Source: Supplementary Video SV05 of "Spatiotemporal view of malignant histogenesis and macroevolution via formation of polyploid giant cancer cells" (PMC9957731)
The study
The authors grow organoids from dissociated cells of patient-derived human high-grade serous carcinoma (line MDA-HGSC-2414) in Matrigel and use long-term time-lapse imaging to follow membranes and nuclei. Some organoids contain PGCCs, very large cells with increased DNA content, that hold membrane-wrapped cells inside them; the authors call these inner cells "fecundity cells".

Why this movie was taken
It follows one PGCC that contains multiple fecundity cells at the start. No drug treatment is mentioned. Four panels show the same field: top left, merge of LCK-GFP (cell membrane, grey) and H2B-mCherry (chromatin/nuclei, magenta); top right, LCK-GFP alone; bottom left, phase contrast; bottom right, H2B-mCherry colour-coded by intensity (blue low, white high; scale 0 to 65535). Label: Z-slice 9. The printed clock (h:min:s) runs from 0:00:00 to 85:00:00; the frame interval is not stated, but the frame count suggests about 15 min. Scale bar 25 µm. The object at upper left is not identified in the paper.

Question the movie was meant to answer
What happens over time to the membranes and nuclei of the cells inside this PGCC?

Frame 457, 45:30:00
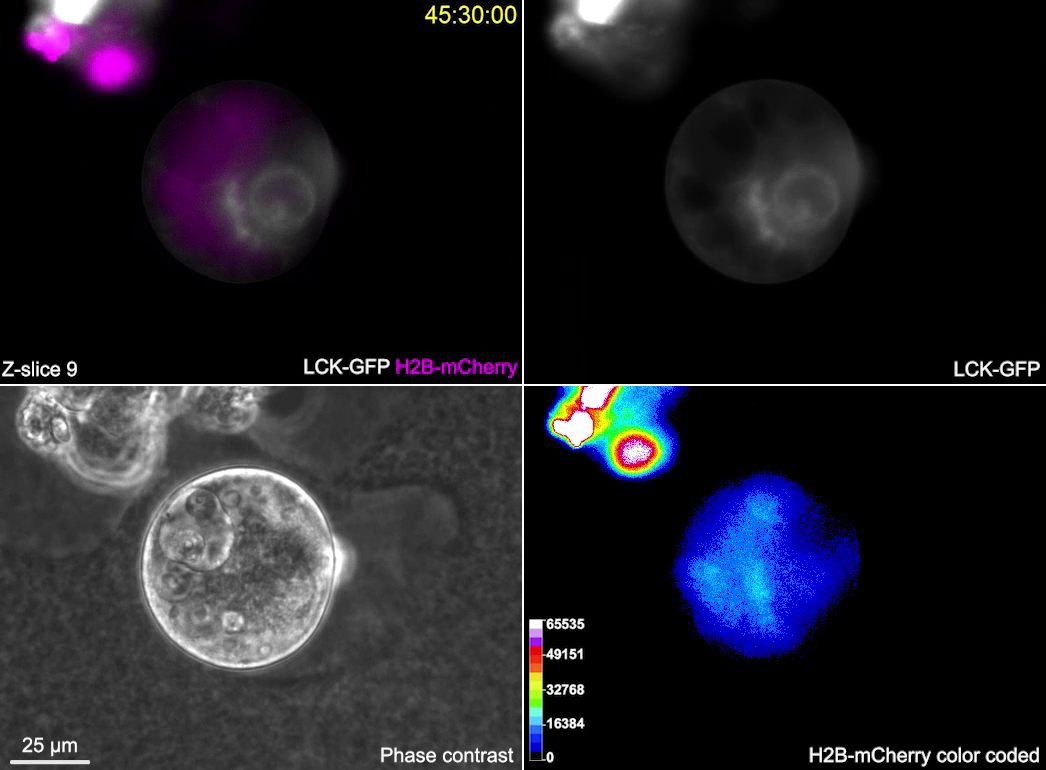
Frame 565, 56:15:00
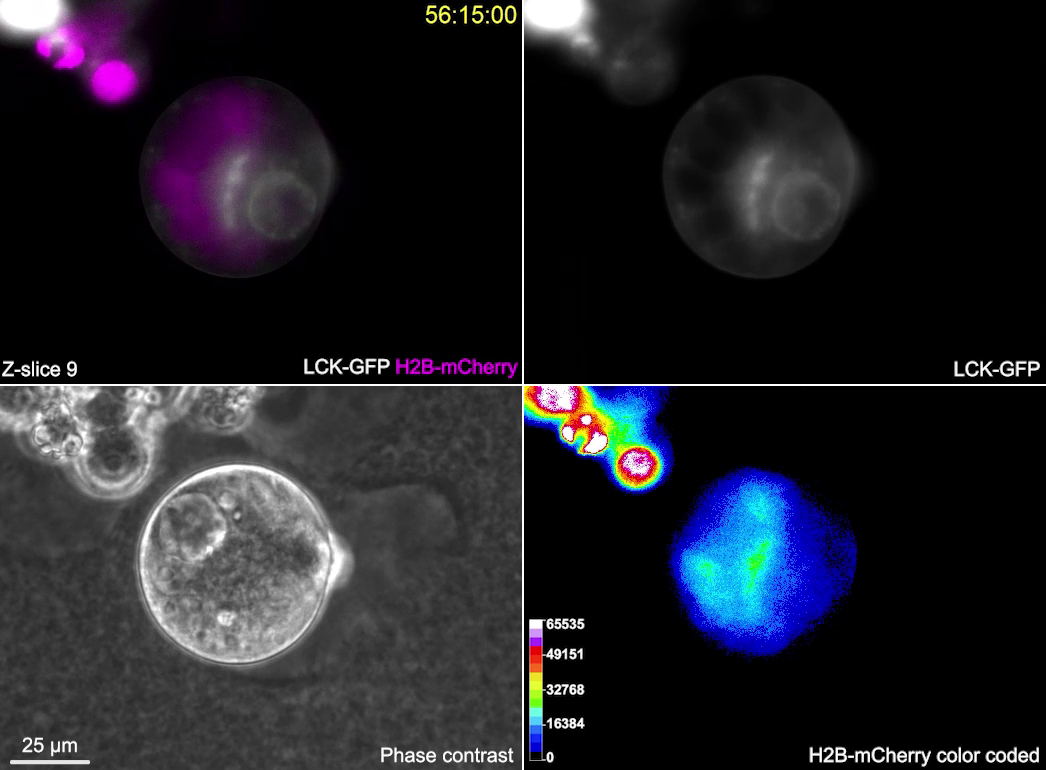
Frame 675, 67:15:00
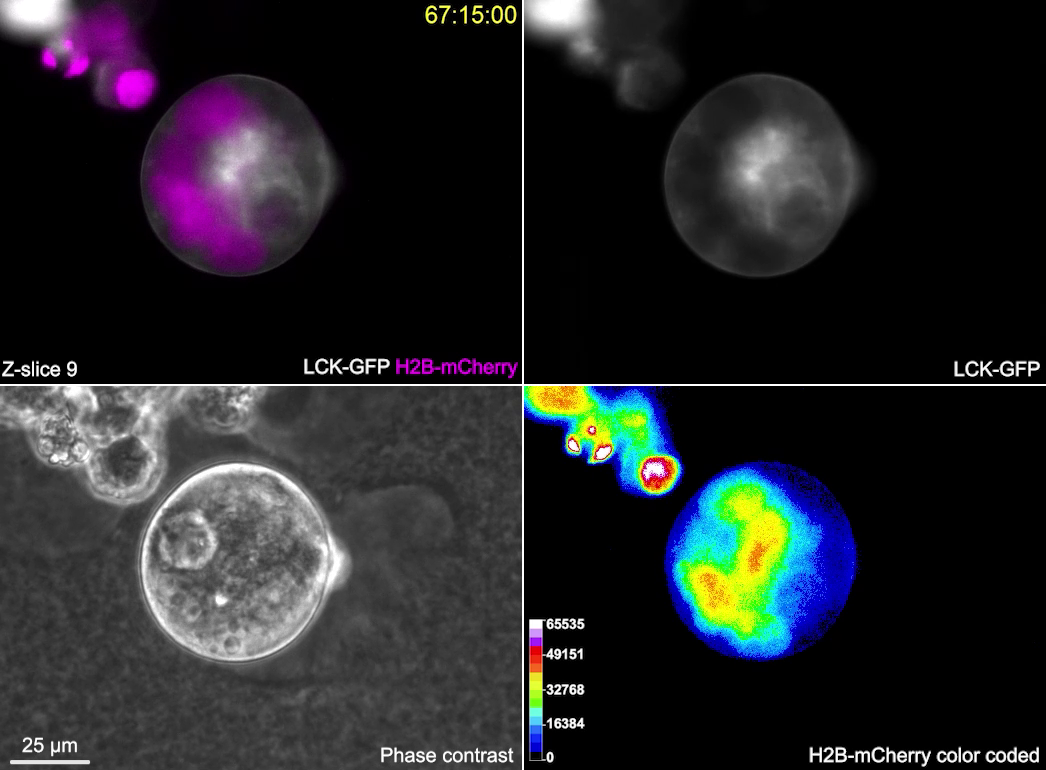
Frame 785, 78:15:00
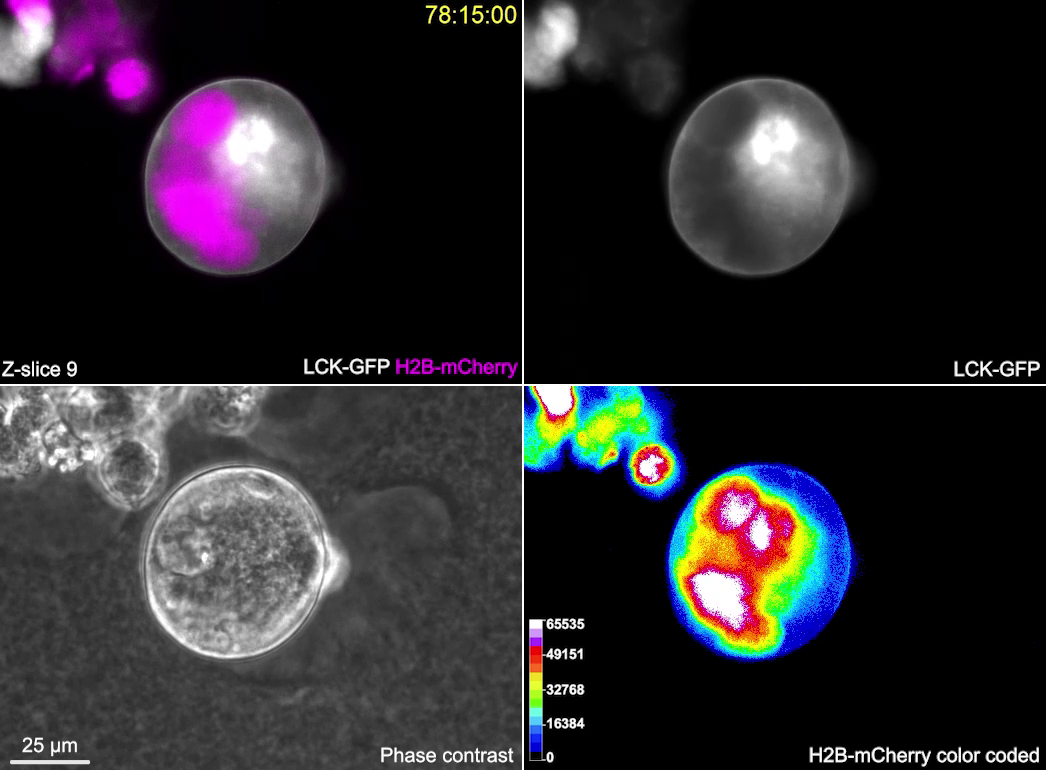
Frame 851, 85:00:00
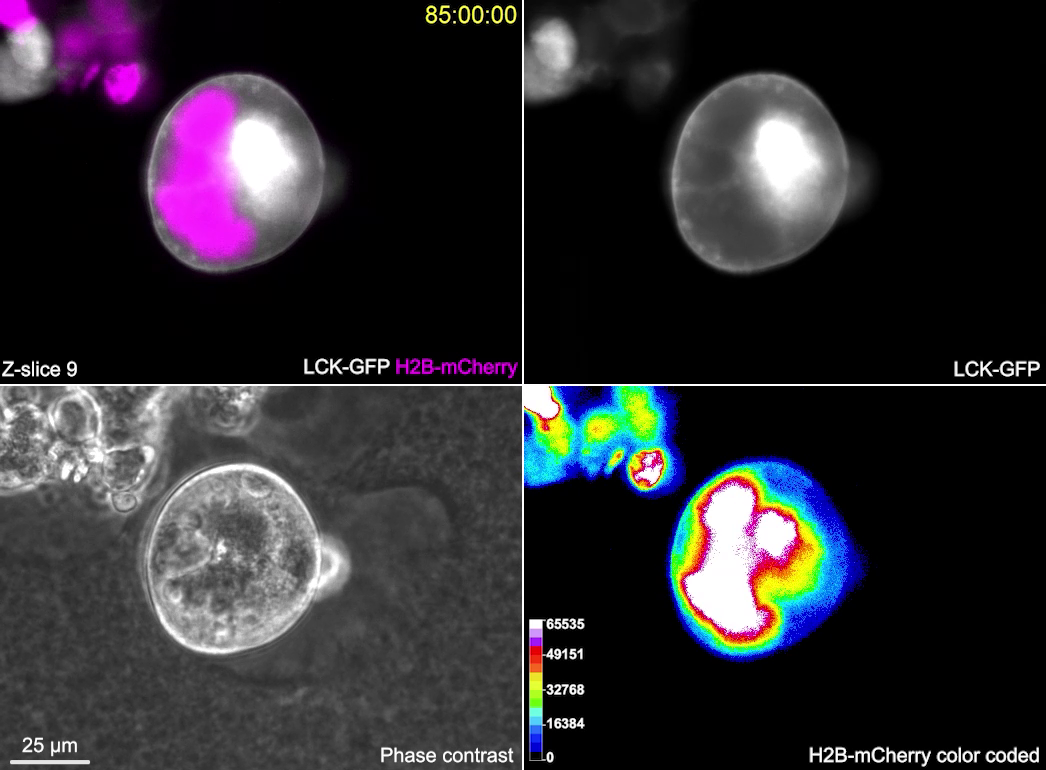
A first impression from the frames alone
The final bright chromatin lobes can be traced to dim lobes already in place at the signal minimum. Seen: by 43:30 to 48:15, when H2B is near its lowest, a faint upper lobe, a faint lobe on the side away from the protrusion and a central streak already form a roughly triangular layout. The later bright lobes grow in about the same places (56:15, 63:00, 72:45, 78:15). Inference: this favours existing host nuclei, or one lobed nucleus, growing brighter in place, over small fecundity nuclei travelling in and fusing late. It does not exclude fusion before about 43:00, or lobes rising axially into focus. This bears directly on what the movie was made to answer.

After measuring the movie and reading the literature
Giant cell's nuclei rebrighten after inner nuclei vanish
In one giant ovarian cancer cell, two nuclei of cells inside it each vanish abruptly inside a vacuole-like space, and nuclear lobes that were already faintly present elsewhere brighten about five hours later, so these two do not visibly build the final nucleus.

The deciding tests (z-stack, nuclear envelope marker, labelled inner cells, lysosome marker) cannot be run on this file, the sequence repeats in 0 of 3 other movies opened, and the supplementary image of this cell (Fig. S7A) was not opened.

The paper uses this movie as its example of decellularization: inner 'fecundity' cells lose their membranes and their nuclei fuse into one giant nucleus. The reader suspected that the bright final lobes were already present, dimly, when chromatin signal was lowest.

That is partly confirmed. The minimum is near 46.6 h. Of four late features, two (upper and left) trace to dim lobes at the minimum, lying in or beside LCK-poor compartments with H2B above their surround. The left lobe moves little until 71 h; the upper drifts about 9 um by 78 h. The central streak traces in position, but it overlies a bright LCK aggregate and sits near a compact body seen at 24-30 h, so it could come from an inner nucleus. The bottom lobe appears only around 60-62 h, and two left compartments draw together. Detailed layout at 48 h correlates only 0.36 with 72 h.

The stronger evidence concerns inner nuclei. Of at least five compact bodies at 24 h, two were followed to their end. They become hollow rings and vanish at 44:00 and 45:00, each between consecutive time points, without approaching a lobe. Phase contrast shows both inside a compartment that persists as a nearly empty, shrinking vacuole. They remove about 7 million units; upper and left lobes gain no more than in a control interval. The rest of the host rose 3.25 million at the first loss and fell 1.46 million at the second, so small diffuse transfer is not excluded. From about 50 h the host gains some 590 million units, roughly 85 times what was lost, and LCK-GFP rises threefold. Fusion of these two cannot supply that. Renewed reporter synthesis is the simplest account, but untested.

Other evidence against: the upper region crept up between 36 and 44.5 h while inner nuclei faded, so earlier incorporation remains open, as do fusion in other planes and coalescence of host nuclei. In SV06 one inner nucleus condenses into dots, but a dim lobe then occupies the spot.

Digestion of inner cells in a vacuole is known (PMC5624876, 9 of 13 cases). What is left as new is two such losses inside a PGCC, in a movie published as nuclear fusion. This concerns one cell and does not show that fecundity cells in general are digested. The full z-stack, tracked from 24 to 60 h, would decide it.

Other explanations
1) Fecundity nuclei fuse into the giant nucleus (authors). Late fusion of the last two: about 10%; none is seen entering a lobe and the signal budget is about 85-fold short. Fusion or incorporation of other inner nuclei before 43 h or out of plane: about 40%, supported by the compact body near the later streak and the slow early rise of the upper region. 2) Coalescence among host nuclei after 50 h: about 35%, compatible with the best reading. 3) Axial shift: about 10% as main cause; phase edge radius and slope are steady from 36 to 80 h, and widefield defocus roughly conserves summed light (established knowledge). LCK edge slope did vary, 0.09 to 0.13, so some shift is possible and may explain the bottom lobe. 4) Global gain or display change: about 5%; after 44 h the neighbour stays at 2.8-3.8 while the host rises about sixfold, though the neighbour moves in and out. 5) Central streak is bleed-through, autofluorescence or aggregate: about 45%; it lies on bright LCK, but the LCK-bright right ring is weak in H2B. 6) The two inner nuclei left the focal plane: about 10%; their phase texture fades too, over the following hours, while the vacuole stays in focus.

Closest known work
Nearest: PMC5624876 (opened in passages): entosis in MCF7/A431, inner cells degraded in the entotic vacuole in 9 of 13 cases, with debris lasting beyond 24 h. Same: inner-cell loss in a vacuole. Left as new: two such losses in a PGCC in a movie published as nuclear fusion, with host lobes rebrightening afterwards. PMC9957731 (source, opened): same cell, opposite reading. PMC7822940 (opened in passages): vacuole pH drops with inner cell death; no PGCC organoid in the passages read. PMC10907354 (opened in passages): review of entotic fates, including feeding the host and possible fusion. PMC11269155 (opened in passages): PGCC review, cannibalism as inner-cell digestion. PMC5177773 (opened in passages): H2B/FUCCI tracking of PGCC endoreplication. Five searches found no re-analysis of SV05, which is a limited search.

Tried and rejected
Merge-panel red minus green as H2B: insensitive near the minimum. LCK-threshold host outline: followed brightness and merged the neighbour; replaced by fixed regions and phase edge. Whole-map correlation (0.70 at 48 h): mostly shared blur, since a 15-degree rotation gives 0.66. SV03 as a control: segmentation confounded. Transfer at 44:00 and 45:00: no repeatable gain, but 7e6 units spread over the host would be hard to detect, so small transfer is not excluded.

